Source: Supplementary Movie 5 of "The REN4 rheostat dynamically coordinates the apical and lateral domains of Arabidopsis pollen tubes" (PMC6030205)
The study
The authors study how growing Arabidopsis pollen tubes keep the plasma membrane at the tip distinct from that along the sides. They combine mutants, live imaging of fluorescent proteins and mathematical modelling, focusing on the small GTPase ROP1 and a WD40-repeat protein, REN4.

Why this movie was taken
It shows the active-ROP1 reporter in a ren4-1 mutant pollen tube, as the counterpart to a similar movie of a wild-type tube. ren4-1 carries a T-DNA insertion in REN4 that strongly reduces its expression. The reporter is CRIB4-GFP, used to visualise active ROP1; the plasma membrane signal at the tip is the part of interest. Single panel, one tube, tip towards the top. Intensity is shown in pseudo-colour; no colour key is given, but blue appears to be low and red to white high. Live confocal imaging, 180 frames over about 900 s, 5 s apart; the printed clock is min:sec (00:00 to 14:55). Scale bar 5 µm.

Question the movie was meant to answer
Where is the CRIB4-GFP signal in a ren4-1 pollen tube, and how do its distribution and the tube's growth change over time?

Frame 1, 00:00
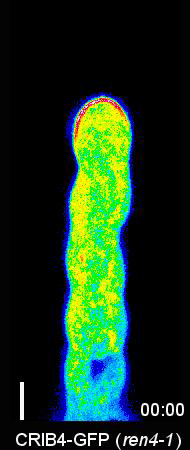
A pollen tube is a single cell that grows only at its dome. There, ROP1 in its active, GTP-bound state sits at the plasma membrane and, in work on wild-type tubes, directs actin and calcium signalling so that vesicles deliver membrane and wall material to the apex. Active ROP1 promotes its own activation, so the cell must also limit it, through GAPs, GDI and endocytic removal, to keep the flanks distinct from the tip. This experiment asks what happens to that boundary when REN4 is strongly reduced. CRIB4-GFP binds active ROP1, so its membrane enrichment marks the active domain, whereas the cytoplasmic signal is mostly unbound reporter.

At the start, this ren4-1 tube is still polarised: CRIB4-GFP forms a strong continuous cap on the apical membrane and fades into the shank. The cap is lopsided, reaching farther down one flank, where it is also strongest, so active ROP1 is not centred on the growth axis. The shank, roughly 7–8 µm wide, carries shallow bulges and constrictions; because its wall preserves earlier tip shapes, these suggest that the tip's width or direction has varied before. Whether the cap will spread, shift or weaken, and whether the tube is elongating now, one frame cannot tell.

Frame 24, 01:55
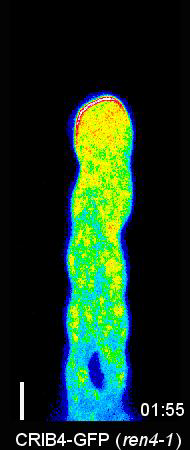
The tip keeps active ROP1 at its membrane but hardly elongates: the outline advances by no more than a few tenths of a micrometre in nearly two minutes, whereas Arabidopsis tubes classed as growing exceed 2 µm per minute (PMC5853864). The CRIB4-GFP cap persists along the sloping shoulder and down the same flank, so a lack of active ROP1 does not explain the near-stall. Delivery of wall material, its recycling or wall yielding may be out of step with ROP1 activity; this reporter cannot tell which.

The cap also pulsates. About every 20 s its apical part dims, leaving brighter arms on the shoulders and a faint reporter-poor area under the apex; then the signal gathers at the apex again. The shank does not fluctuate with it, so neither focus nor illumination explains this. Active ROP1 is therefore probably removed or moved, and restored, within seconds despite reduced REN4. Calcium spikes every 17 ± 5 s occur in non-growing tubes (PMC5853864) and could be linked; calcium is not imaged here.

From about 00:45 the dome deforms: the ROP1-rich shoulder flattens into a slope, leaving the highest point nearer the opposite flank. Uneven wall deposition or stiffness could do this. A reporter-excluding compartment in the shank, probably vacuole, changes shape within tens of seconds. Cytoplasmic reporter rises near the tip and falls in the shank, probably reflecting redistributed cytoplasm.

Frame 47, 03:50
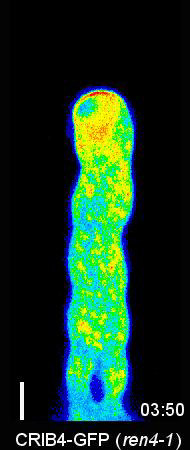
Active ROP1 withdraws from the flank as the deformed shoulder swells outward. The CRIB4-GFP cap is still strongest along the shoulder around 02:15, then weakens. The apex fades by 03:30 while a flank patch persists, but by 03:50 that patch is mostly gone and a short, modest band sits at the apex. The dome's cytoplasmic reporter stays bright, so bleaching alone cannot explain the loss; inactivation or removal of ROP1 now probably outpaces activation. Reduced REN4 has therefore not fixed the lopsided domain in place.

The shoulder fills out and the dome becomes rounder and more symmetric, advancing roughly 0.7–0.8 µm. High ROP1 activity preceded this bulge, consistent with delayed exocytosis or wall yielding; ROP1 activity leads growth in other pollen tubes.

A reporter-poor area emerges beneath the shoulder, clearest by 03:50. It is less sharply excluded than the shank compartment, so it may be packed vesicles, or an organelle partly in the focal plane.

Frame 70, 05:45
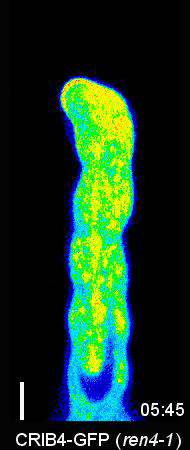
The tube turns: growth concentrates on the flank that carried the strongest active ROP1 earlier, and a narrower, rounded tip pushes out obliquely. The apical CRIB4-GFP cap is still clear at 04:10 but largely gone by 04:30, yet the new tip moves about 1.5 µm forward and a similar distance sideways, at up to about 1.8 µm per minute between about 04:30 and 05:05. Expansion thus continues while membrane ROP1 activity is low. Wall loosened or material delivered before the decline may sustain it. Equally, growth may itself lower ROP1 activity: exocytosis delivers the ROP1-inactivating GAP REN1 to the tip (PMC5698331), and new membrane dilutes what is there. Timing alone cannot separate the two.

By 05:45, as the advance slows, active ROP1 reappears as a modest, thin cap around this displaced tip, with little on the opposite shoulder. Reduced REN4 therefore still permits a fairly confined domain to re-form, but its axis wanders.

The reporter-poor area fills the emerging bulge until about 05:35, then gives way to a diffuse, reporter-poor streak along that flank. A vesicle pool dispersing as ROP1 recovers could explain this, as could an organelle retreating.

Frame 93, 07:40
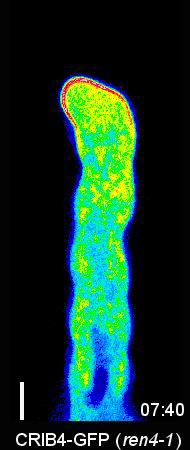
Active ROP1 now amplifies and spreads across the dome while growth almost stops. CRIB4-GFP first strengthens around the displaced tip, extends over the slope and down the near flank by about 06:40, and by 07:40 forms an intense band reaching the opposite shoulder and down both sides. The domain has more than doubled in length, yet the apex advances only about 0.2 µm. High ROP1 activity with little expansion repeats the first two minutes, so activity and growth are again out of step.

Self-activation plus lateral diffusion, with too little inactivation or endocytic removal at the edges, would produce this spread; reduced REN4 probably weakens that restraint, though this movie alone cannot show it. Cytoplasmic reporter declines in the shank, partly perhaps through membrane recruitment or bleaching.

A reporter-poor patch beneath the tip is still distinct at 06:25–06:40, after the cap has strengthened, weakening my link between its dispersal and ROP1 recovery. The shank vacuole keeps remodelling, so the stalled cell remains active.

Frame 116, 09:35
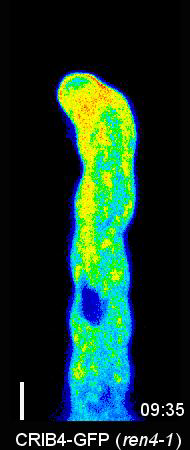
The tube reverses the spread of active ROP1, then begins another push in the same oblique direction. CRIB4-GFP leaves the opposite shoulder and lower flanks first, contracting to a cap around the displaced tip by about 08:20–08:40. That cap then weakens, leaving by 09:35 a thin rim and a stronger remnant on the slope. Inactivation or endocytic removal therefore still works when REN4 is reduced; it may be late or weak rather than absent.

The apex barely moves until about 08:40, then advances roughly 0.5 µm, mostly as the cap declines, and a shallow notch separates the new bulge from the old shoulder. This second repeat shows that growth is fast when the cap is weak and slow when it is strong. Because growth picks up about as the cap starts to fall, it could be a delayed effect of earlier ROP1 activity, or renewed secretion and membrane addition could be what lowers ROP1 activity.

A reporter-poor zone reappears faintly beneath the tip by about 08:00, while the cap is strong, and becomes clear as growth resumes. Vesicles gathering at the growing tip could explain it. Cytoplasmic reporter rises behind the tip, perhaps partly released from the membrane. A compact vacuole-like body appears farther forward by 09:05 and moves about 4 µm tipward between 09:15 and 09:35, so cytoplasmic transport remains vigorous.

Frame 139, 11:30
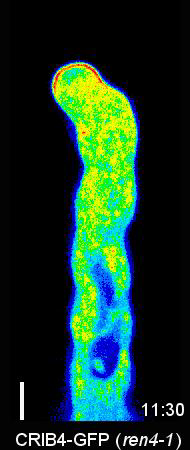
The tube completes a third growth pulse and then rebuilds its active-ROP1 domain as growth slows. The apex advances about 1 µm by 10:15, along the same oblique axis, but only another 0.3 µm or so by 11:30. CRIB4-GFP is weak or patchy during the fast phase; it stays uneven, shifting between the slope and the outer flank, until a strong, continuous cap forms by 11:30. This again fits expansion sustained by earlier ROP1 activity, although timing alone cannot prove cause.

The new cap covers the bulge and stops near the notch, sparing the old shoulder. The ren4-1 cell can therefore still confine the domain, at least early in its build-up; the last wide spread came later in that phase.

The reporter-poor zone persists beneath the tip and shrinks as the cap strengthens, as vesicle consumption might produce. Two vacuole-like bodies move tipward until about 10:50, then retreat, the rear one by roughly 5 µm in the last 20 s. Its reporter-containing inclusion is probably a cytoplasmic fold.

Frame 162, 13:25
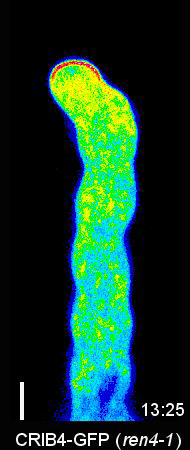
The tube stays in its slow phase while active ROP1 builds up further and its cap pulsates. From about 12:00 the cap cycles roughly every 16 s: it gathers as a short, intense band at the apex, then dims there and extends along both sides of the bulge into the notch, before gathering again. The apical change is large and the shank does not share it, so it is local to the tip. Activation and removal, or movement along the membrane, thus remain fast when REN4 is reduced. The pace resembles the calcium spikes of non-growing tubes (17 ± 5 s, PMC5853864), but three images per cycle resolve it poorly.

Averaged over these cycles, the domain strengthens at the apex, draws back slightly from the outer flank and ends near the notch. The last build-up crossed the whole dome, so wide spreading is not inevitable. Removal at the edges may be more effective this time, or the narrower bulge and notch may help contain the domain. The apex advances only about 0.4–0.6 µm.

The reporter-poor zone beneath the cap does not shrink steadily; it opens when the apex dims and closes when the apex brightens. Vesicles gathering and then fusing or dispersing could do this. Cytoplasmic reporter stays high behind the tip. The vacuole-like bodies, apparently joined at 11:50, retreat about 15 µm in uneven steps. Their inclusion appears open to the cytoplasm at 11:50, supporting a fold.

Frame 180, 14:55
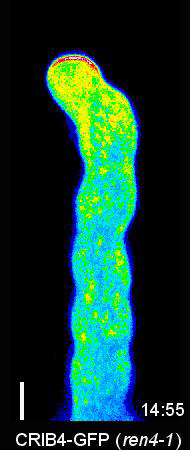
The tube creeps forward a little faster while active ROP1 is still high and pulsating. The CRIB4-GFP cap keeps alternating, roughly every 16 s, between an intense band at the apex and a dimmer apex with longer arms; the short band at 14:55 is the gathered phase, so it does not by itself show a lasting narrowing. What lasts from about 14:20 is a bias: the notch-side slope becomes the strongest part while the outer side weakens slightly. The outline advances about 0.7 µm, mostly after 13:55, at roughly 0.5 µm per minute, so slow expansion is possible under a strong cap. Whether a fourth full pulse follows is unseen.

The reporter-poor zone opens and closes with the same rhythm, largest when the apex is dim, as expected if vesicles repeatedly gather and disperse or fuse. The vacuole-like body retreats out of view.

Over 15 minutes this cell gains about 5.5 µm in height, or about 7 µm along its oblique course, in pulses. Its active-ROP1 domain varies in size and position rather than being permanently spread. A wild-type tube recorded the same way also stalls under a strong cap, grows with a weak one and bends, but advances about 22 µm; slow growth is therefore the clearest contrast between these two cells.

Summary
A pollen tube elongates by adding membrane and wall at one dome, where self-activating ROP1 promotes exocytosis and inactivation or endocytic removal limits its spread. In this ren4-1 tube, strong ROP1 activity and fast growth alternate. CRIB4-GFP first formed a lopsided cap while the apex almost stalled (00:00–01:55). The ROP1-rich shoulder then swelled as the cap faded (02:15–03:50), and a narrower tip pushed out obliquely, mostly from 04:30 to 05:05, with little active ROP1 at its membrane. The domain re-formed and spread across the dome by 07:40 with little growth, contracted by about 08:40, and faded as another push ran to about 10:15. A third domain, built by 11:30, strengthened but stayed largely confined to the bulge while the tube crept forward. On top of this slow alternation, the cap pulsated every 15–20 s in the first and last slow phases. The tip gained about 5.5 µm in height, or about 7 µm along its oblique course. Growth could follow earlier ROP1 activity after a delay, or growth could itself lower ROP1 activity; the timing fits both.

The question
The movie answers this clearly for one tube: active ROP1 stays at the tip membrane, but its extent, position and strength fluctuate. It is lopsided at 00:00, short and weak at 03:50, spread over both sides of the dome at 07:40, confined to the bulge at 11:30, and biased towards the notch side from 14:20. Growth is slow, pulsed and bent, reaching 1.2–1.8 µm per minute when the cap is weak and a few tenths when it is strong. The companion wild-type tube shows the same inverse relation, a cap spread over both flanks during a stall of several minutes, and bending, but it reaches about 3 µm per minute and advances about 22 µm. Spread, lopsidedness and stalls therefore cannot be assigned to REN4 loss from these two cells; averages over many tubes are needed.

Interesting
The fast rhythm is the least expected feature. In each cycle the apical band dims, arms brighten on the flanks and a reporter-poor area opens beneath the apex; then the band re-forms. Its pace (about 21 s early, 16 s late) resembles the calcium spikes of non-growing Arabidopsis tubes (17 ± 5 s, PMC5853864), and I found no equally regular rapid cycle in the wild-type tube's stall. With one tube each and 5 s sampling, a link to REN4 is a guess. Faster imaging with a calcium reporter would test it.

The slow alternation, about five minutes between growth peaks, is far longer than the roughly 49 s growth oscillation measured in an Arabidopsis tube (PMC5853864). Late ROP1 removal in the mutant need not be the cause, since the wild-type tube's slow and fast phases last even longer. Because exocytosis brings the inactivating GAP REN1 to the tip (PMC5698331), secretion during growth could lower ROP1 activity. Exocytosis reporters and acute block of secretion would separate this from a delayed effect of ROP1.

The reporter-poor zone is deepest during growth pulses in both tubes, which favours the vesicle-rich apical cytoplasm over a stray organelle. A RabA4b or FM4-64 signal there would confirm it.

The domain crossed the dome before the notch formed, but later ended near it. Tip shape may help confine ROP1; this is speculative. Measuring domain edges against curvature in many tubes would test it.

